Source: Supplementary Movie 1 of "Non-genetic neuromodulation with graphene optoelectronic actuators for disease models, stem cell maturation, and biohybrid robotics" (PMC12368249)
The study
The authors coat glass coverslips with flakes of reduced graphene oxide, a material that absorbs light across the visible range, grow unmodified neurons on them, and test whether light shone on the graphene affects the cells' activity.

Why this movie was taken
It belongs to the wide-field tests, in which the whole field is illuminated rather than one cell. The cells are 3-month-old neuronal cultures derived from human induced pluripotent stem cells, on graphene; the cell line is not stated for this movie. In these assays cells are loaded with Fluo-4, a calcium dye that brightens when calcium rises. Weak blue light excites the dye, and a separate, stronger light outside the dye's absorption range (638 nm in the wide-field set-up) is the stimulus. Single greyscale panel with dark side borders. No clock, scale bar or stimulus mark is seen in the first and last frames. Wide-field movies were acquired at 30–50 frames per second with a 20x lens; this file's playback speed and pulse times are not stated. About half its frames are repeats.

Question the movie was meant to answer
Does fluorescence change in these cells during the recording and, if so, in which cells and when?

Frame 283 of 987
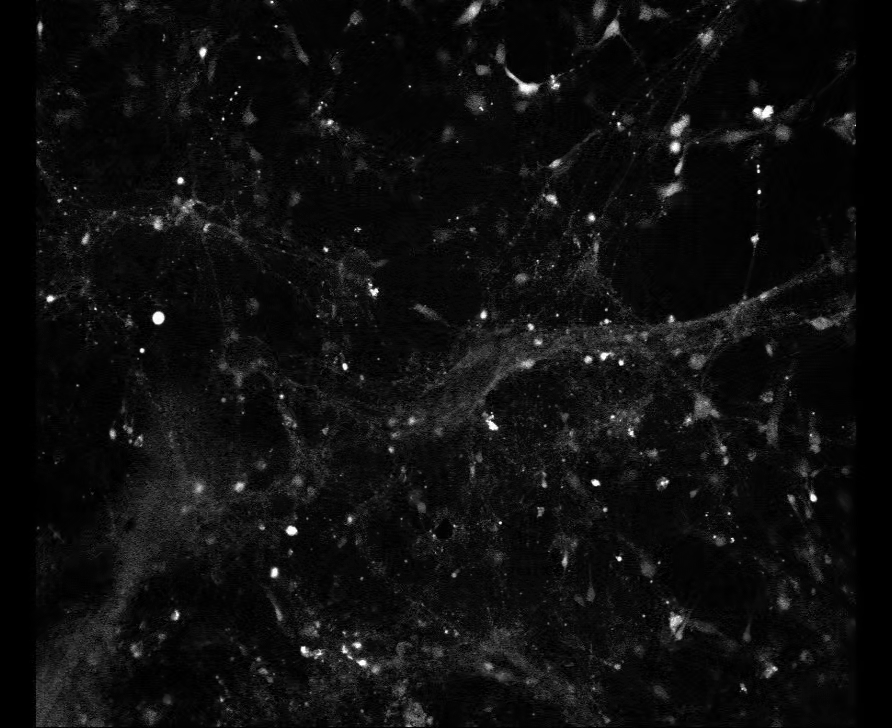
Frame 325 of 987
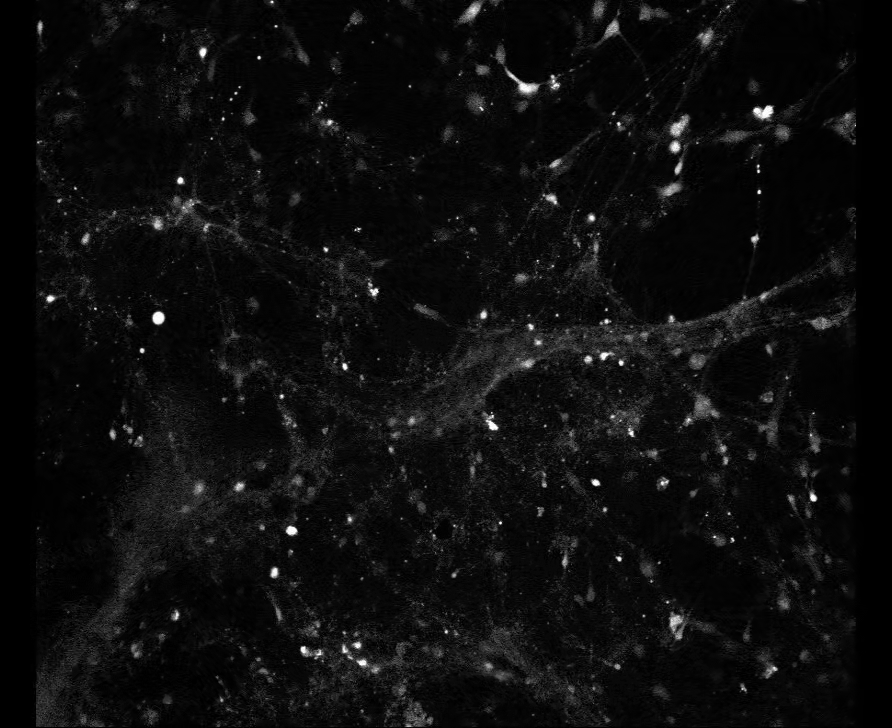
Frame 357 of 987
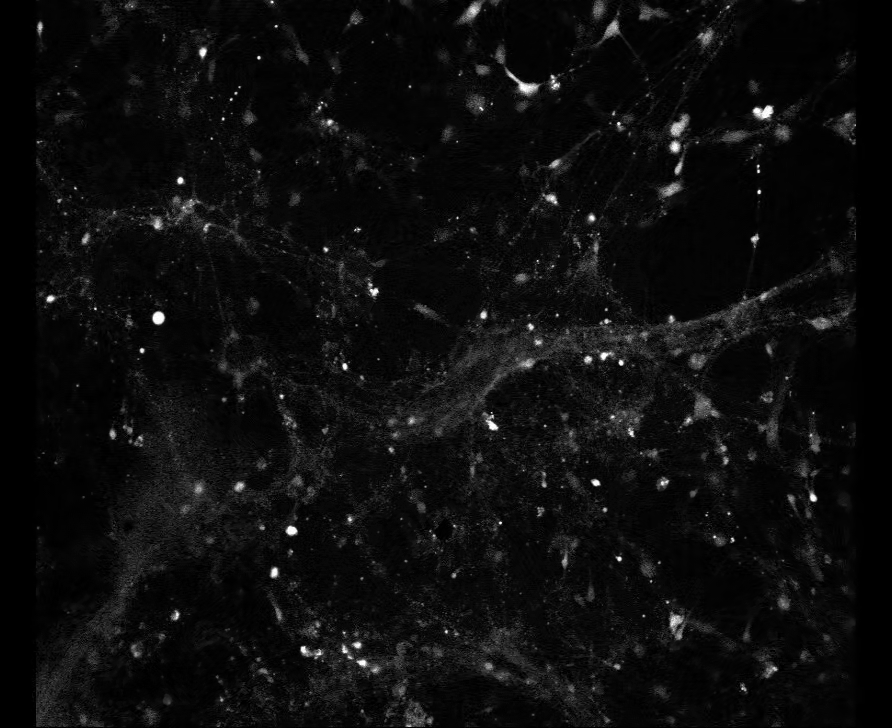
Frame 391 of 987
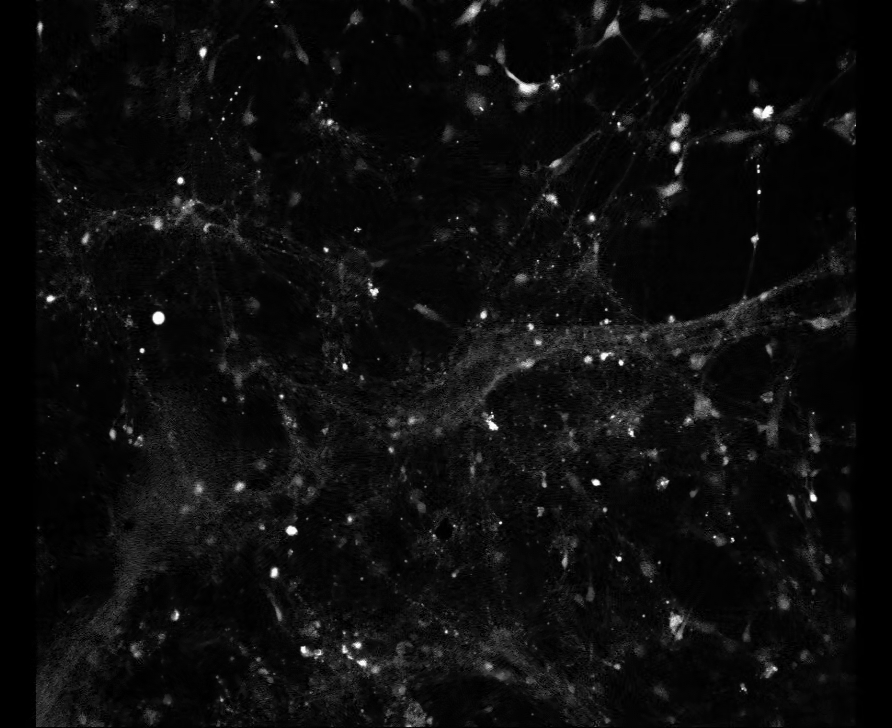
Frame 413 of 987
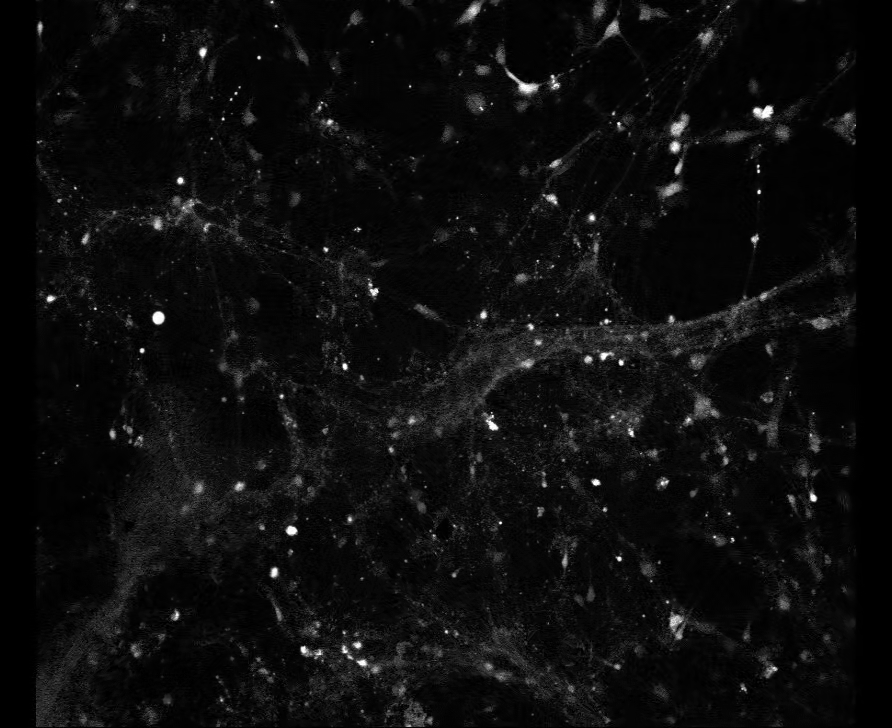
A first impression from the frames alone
Rises switch off without a calcium-clearance tail. The notes give a flat top and a return to rest within one new image on every beat. Apparent duration follows a repeating pattern of about 6, 8 and 8 frames, as a fixed pulse of about 22% of the period would when sampled on alternate frames. In neurons generally Fluo-4 decays over hundreds of milliseconds or more, and cells differ in timing; here there is neither decay nor lag. Stimulus light or a glow it excites therefore probably dominates (inference). Red-excited autofluorescence of old or dying cells is another possible source. A small calcium signal under the pulse could remain hidden.

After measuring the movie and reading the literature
Neuron flashes follow the lamp, not calcium
In one movie, twelve flashes presented as nerve-cell calcium signals switch off within one image in 95 of 98 measured spots and carry the camera's row-by-row readout pattern, so most of their brightness is probably light that exists only while the stimulus lamp is on.

Not testable here: raw frames, a pulse with blue light off, blocked calcium entry, a dye-free dish. What follows rests on one compressed movie.

A neuron's calcium rise outlasts its trigger, because calcium must be cleared from the dye, and cells differ in timing. The twelve rises here mostly do neither. They recur every 33.3 file frames with the repeating image counts of one fixed pulse sampled on alternate frames. The authors' table has the same beats at 30 ms per sample, and its Neuron 3 heights track the hazy mass at r=0.91. That gives a 1-s period and about 196 ms lit. The first dark image is under 20% of plateau in 95 of 98 spots and 64 of 68 bright somata; in the mass it is 1.6%, where a planted 10% tail reads 4.8%. Against this, 8 of 98 spots keep a significant residue, 2 of them for three images, and weak regions keep 9-14%. Compression of tail-free video gives similar weak-region values, so a small calcium part is neither shown nor excluded.

The new evidence is in the images caught mid-switch. At onset the middle camera rows are least lit and both edges most, in 4 of 4 images. At offset the middle exceeds the bottom in 4 of 4, but the top in only 2 of 4, and a straight slope fits as well. Fully lit images are flat. The Methods name an Orca-Flash4.0, whose V3 model is described as reading from centre to edges at about 10 us per row. I infer that brightness follows the lamp within milliseconds; tissue would not know the camera's middle row.

The rise map differs from the resting dye map, and the darkest cell-free ground rises on 12 of 12 beats. Whether the light is leaked 638 nm or red-excited autofluorescence is untested. Two-fold beat heights and ramps inside some beats remain unexplained. Real slow signals exist in this dish, such as a cell that steps up before the first pulse, and cells in Movies 2 and 3 decay slowly.

The paper presents these rises as neuronal calcium. A reviewer twice called them artefacts; the authors replied that ~300-ms signals cannot come from 5-ms light and cited this movie. Their table falls more slowly than the movie's mass in 7 of 7 beats checked and its background is flat, both against my reading; 41 of 72 Neuron 1 pulse values also leave the grid kept at rest, for reasons I cannot tell. The suspicion is in print; the row-order evidence was not found there. The paper's other assays are untested here.

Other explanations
(a) Calcium transients as the bulk, as the paper says: about 4%. Needs clearance within one 60-ms image and shutter-ordered timing. True slow signals are visible here: cell (688,570) steps up near frame 210, before pulse 1, and decays over hundreds of frames.
(b) A small calcium response hidden under or just after the pulse: about 15%, not excluded. For: 8/98 spots with a significant first dark image, 2/98 lasting three images. Against: 0/68 somata lasting; tail-free synthetic video leaves a similar residue in weak regions.
(c) Autofluorescence of old or dying cells versus scattered 638 nm light: untested, cannot be told apart in one grey channel.
(d) Blue excitation modulated by the lamp driver: about 3%; predicts a rise proportional to resting dye, not seen.
(e) Compression or splicing as the cause of the rises: under 2%; the same 12 beats are in the authors' table.
(f) A travelling wave giving the row order: under 2%; the onset V appears in both left and right parts of the field.

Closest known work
PMC12368249 (opened, with its review file) is nearest: the reviewer's artefact suspicion is the same idea. Left as new: fixed ~200-ms box, tail counts per spot, row-order signature.
PMC11133488 (opened): ORCA-Flash4.0 V3 scans from centre to top and bottom, so light changing during exposure mixes across rows; a method paper, not a calcium artefact.
PMC11727817 (opened): Fluo-4 AM in brain slices falls about 8% dF/F per second after stimulation; tissue and stimulus differ.
PMC5352684 (opened): no calcium response found for another claimed stimulation method; different cause.
PMC5964174, PMC5845553 (abstract openings only): light artefacts in electrode recordings, not calcium images. PMC6466639 (abstract opening only): opsin-reporter crosstalk. No correction or reanalysis turned up.

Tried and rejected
Straight row gradient at onset: rejected, V fits better, column control flat; at offset it could not be rejected. Post-pulse residue read as calcium: not accepted, not excluded. Blue-excitation modulation: rejected by the map. Duplicate images making sharp edges: kept images are all distinct. Saturation: few scattered spots, not the mass. Codec refresh: frame-difference steps about every 150 frames, not the pulse period. The share of somata rising with the pulse (70.5% of 711, median 2.1 levels) resembles the paper's 68.2%, but cell-free ground rises too, so I draw nothing from it.

